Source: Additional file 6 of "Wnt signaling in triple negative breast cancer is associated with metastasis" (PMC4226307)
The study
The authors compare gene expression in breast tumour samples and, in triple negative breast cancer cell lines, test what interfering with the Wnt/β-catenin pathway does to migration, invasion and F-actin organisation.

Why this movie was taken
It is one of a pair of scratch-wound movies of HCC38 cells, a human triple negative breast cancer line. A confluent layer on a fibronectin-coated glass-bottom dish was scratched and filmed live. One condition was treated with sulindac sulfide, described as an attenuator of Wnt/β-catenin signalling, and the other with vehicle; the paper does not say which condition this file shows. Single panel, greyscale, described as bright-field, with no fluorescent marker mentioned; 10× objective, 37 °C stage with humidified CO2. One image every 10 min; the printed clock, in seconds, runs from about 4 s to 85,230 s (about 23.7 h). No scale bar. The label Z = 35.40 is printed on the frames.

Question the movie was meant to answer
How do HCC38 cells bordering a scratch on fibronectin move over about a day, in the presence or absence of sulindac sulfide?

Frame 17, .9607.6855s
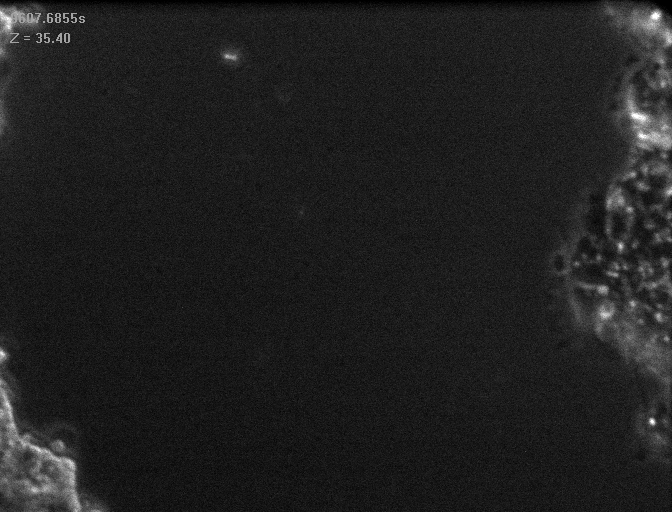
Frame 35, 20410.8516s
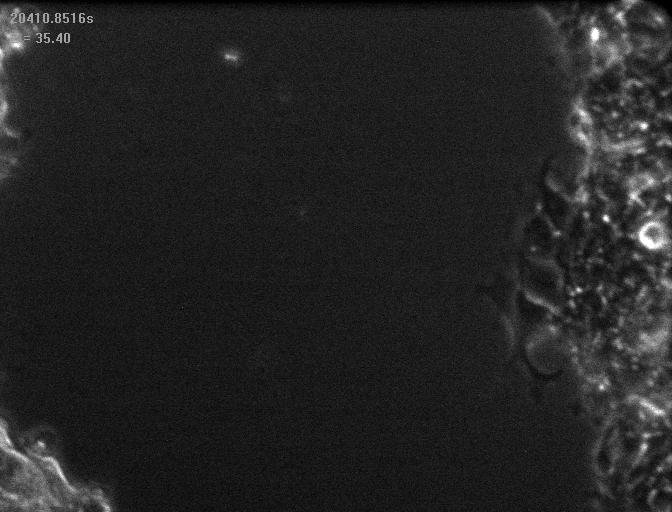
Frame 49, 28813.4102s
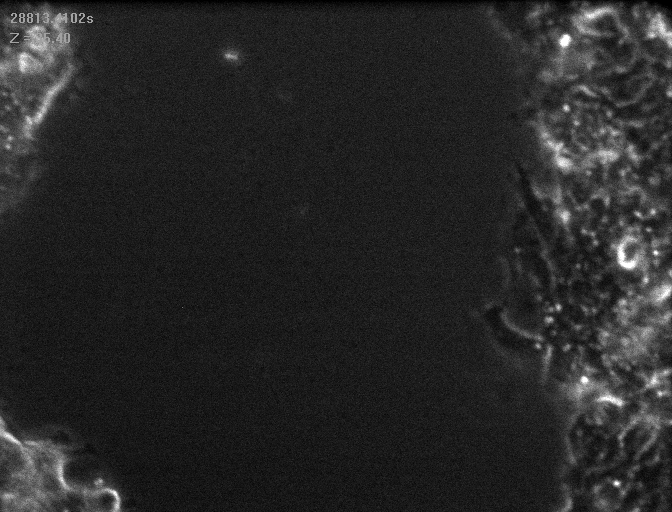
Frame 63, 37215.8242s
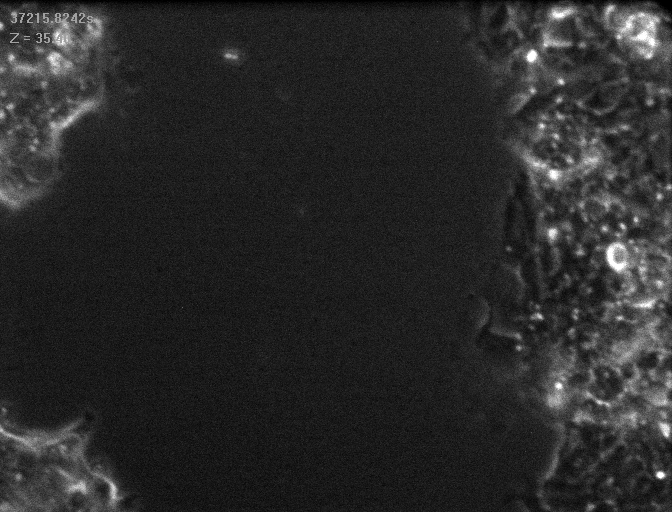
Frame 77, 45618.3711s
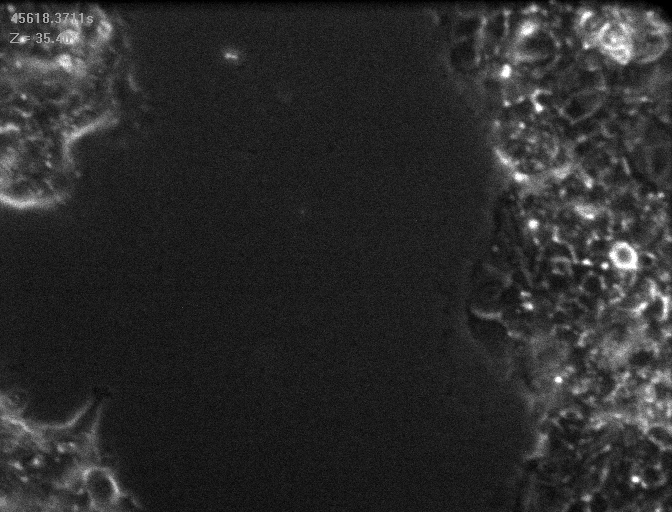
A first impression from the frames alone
One rounded group appears to keep its identity for about 20 h and cycle between a tight circle and an open shape. Frames: the second group to enter (frames 13-29) is already rounded, with a bright lower rim. It blurs and spreads at about frames 33-45, is circular again at about 49-82, loses its outline at 87-94, becomes a crisp and smaller circle at 96-106, opens at 114-122, closes near 126 and dissolves by 143. The notes treat the frame 96 circle as a new event. The sheets suggest the same unit was there much earlier, in the same place relative to its neighbours. Inference: a long-lived contractile unit, either several tightly joined cells or one giant or multinucleate cell, repeatedly tightens and relaxes while being carried forward. In other epithelia, groups can behave as contractile rosettes or domes, but irregular cycling over hours inside a moving tumour cell sheet is not explained by the background. Continuity through frames 33-45 is the weakest link.

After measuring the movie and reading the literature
One tumour-cell patch tightens once while migrating
In a sheet of breast cancer cells moving into a scratch, one granular patch at the edge can be followed for about 19 hours; it is round, becomes ill-defined, then suddenly tightens into a smaller circle that slowly fades, with no demonstrated repeated cycle.

First, what could not be tested: cells cannot be counted, height cannot be measured and contraction cannot be timed in this unlabelled, single-plane movie. Everything below concerns one patch in one movie.

The first reader's central claim, that the round group seen early is the one that is conspicuous at frame 96, holds as far as a tissue patch is concerned. Forward and backward tracking between frames 29 and 143 agree within about 6 px, with no break at the suspected weak point, 33-45, and bright rim pieces travel with the patch. Tracks seeded 10 px away keep their offset, so this does not prove that the same cells stay inside.

The claim of cycling is mostly not supported. I compared how ring-like the patch is with 193 positions at the same depth behind the same margin. It exceeds their 90th percentile in 9 of 9 frames at 21-29, only 15 of 38 at 35-72, 13 of 14 at 73-86, 6 of 9 at 87-95 and 12 of 12 at 96-107. It then stays above in all 26 frames from 108 to 133, and in 7 of 10 at the end. Only 2 of the 12 tight frames exceed the null maximum. So the shape goes from round to ill-defined, partly round, then abruptly tighter and smaller, and slowly fades. The reported opening at 114-122 and closing near 126 is a small dip and rise.

The jump at 95-96 is the patch's largest one-frame change, with little change in distant tissue. Ring score and local sharpness correlate weakly over the movie but not from frame to frame, so whole-field focus is unlikely and local height change remains possible.

At 96-97 a smooth ring encloses two dark lobes and a bar, which suggests one large or cell-in-cell tumour cell (about 40%). Later the rim is segmented, as in a cluster (about 32%). I saw no division, and the ring outlasts an ordinary mitotic rounding, so I do not claim mitosis. A similar body in the companion movie has rim contrast no greater than ordinary round cells there, so repetition is not established. The stated optics leave size open.

The source paper gives these movies one sentence; Figure 3, its only figure of this experiment, does not show the unit. HCC38 clustering (PMC9084912) and giant breast cancer cells (PMC5923373) are already known. What remains is one descriptive example of modest interest.

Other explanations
1. Tight multicellular cluster or small dome whose border tightens (about 32%). For: granular, segmented bright rim; HCC38 forms clusters (PMC9084912); size at nominal scale. Against: smooth whole ring at 96-97. Not excluded.
2. Different cells or flaps overlying the same patch make the outline (about 16%). For: tracking follows tissue, not cells; lobes repeatedly cover the upper-left side; two streaked borders form beside it late. Against: rim spots persist.
3. Local height or focus change (about 12%). For: single plane; ring score and unit/neighbour sharpness correlate weakly (Spearman 0.23, p = 0.012, frames not independent); sharpness is 0.92 in 35-72 and 1.01 in 96-107, and individual values dip to 0.83 near 37. Against: frame-to-frame changes do not correlate (0.04, p = 0.65); sharpness already 1.02 in 87-95, before the jump, and lowest (0.87) in 125-143 while the ring is still present to 133; static debris stable. Global focus jump unlikely; local rise remains possible.
4. Regular contractile cycling: not supported; included under novel_case only as irregular changes.

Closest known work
Nearest, opened at passages: PMC9084912, live HCC38 by DIC; cells form tight clusters that loosen with density; average nucleus about 30 um. Same cell line and clustering; differs: population measure, no single patch followed as it tightens. Left as new: one descriptive example at a scratch edge.
PMC5923373 (opened at passages): spontaneous giant cells in breast lines such as MDA-MB-231; filmed multinucleate cells. Differs: not HCC38, no scratch.
PMC6721694 (opened at passages): mitotic slippage and cytokinesis failure filmed in heated MCF-7/MGC-803. Differs: stress, lines; mitosis is not shown here.
PMC5505699 (opened at passages): mitotic rounding and entosis. Differs: labelled, Cdc42 depletion.
PMC13336123 (opened at passages): HCC38 collective wound migration; no such unit in passages read.
PMC10690596 (abstract only): epithelial domes.
Searches for hour-scale pulsing of epithelial groups found no match in titles and abstracts, which does not show absence from print.

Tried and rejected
Whole-field ring search finds equal or better isolated rings elsewhere in the main movie, so a ring in one frame is not distinctive. Free-radius fits jump between 18 and 45 px. Mitosis-like rounding was my first favoured reading and was withdrawn after checks. My first statement that sharpness had no relation to shape was wrong and is replaced by the weak correlation in a check. 'Twice its neighbours' in file 5 withdrawn. Micrometre sizes and treatment assignment not settled. The tracked centre path was set by hand at key frames, and nearby frames are correlated, so frame counts are not independent tests.

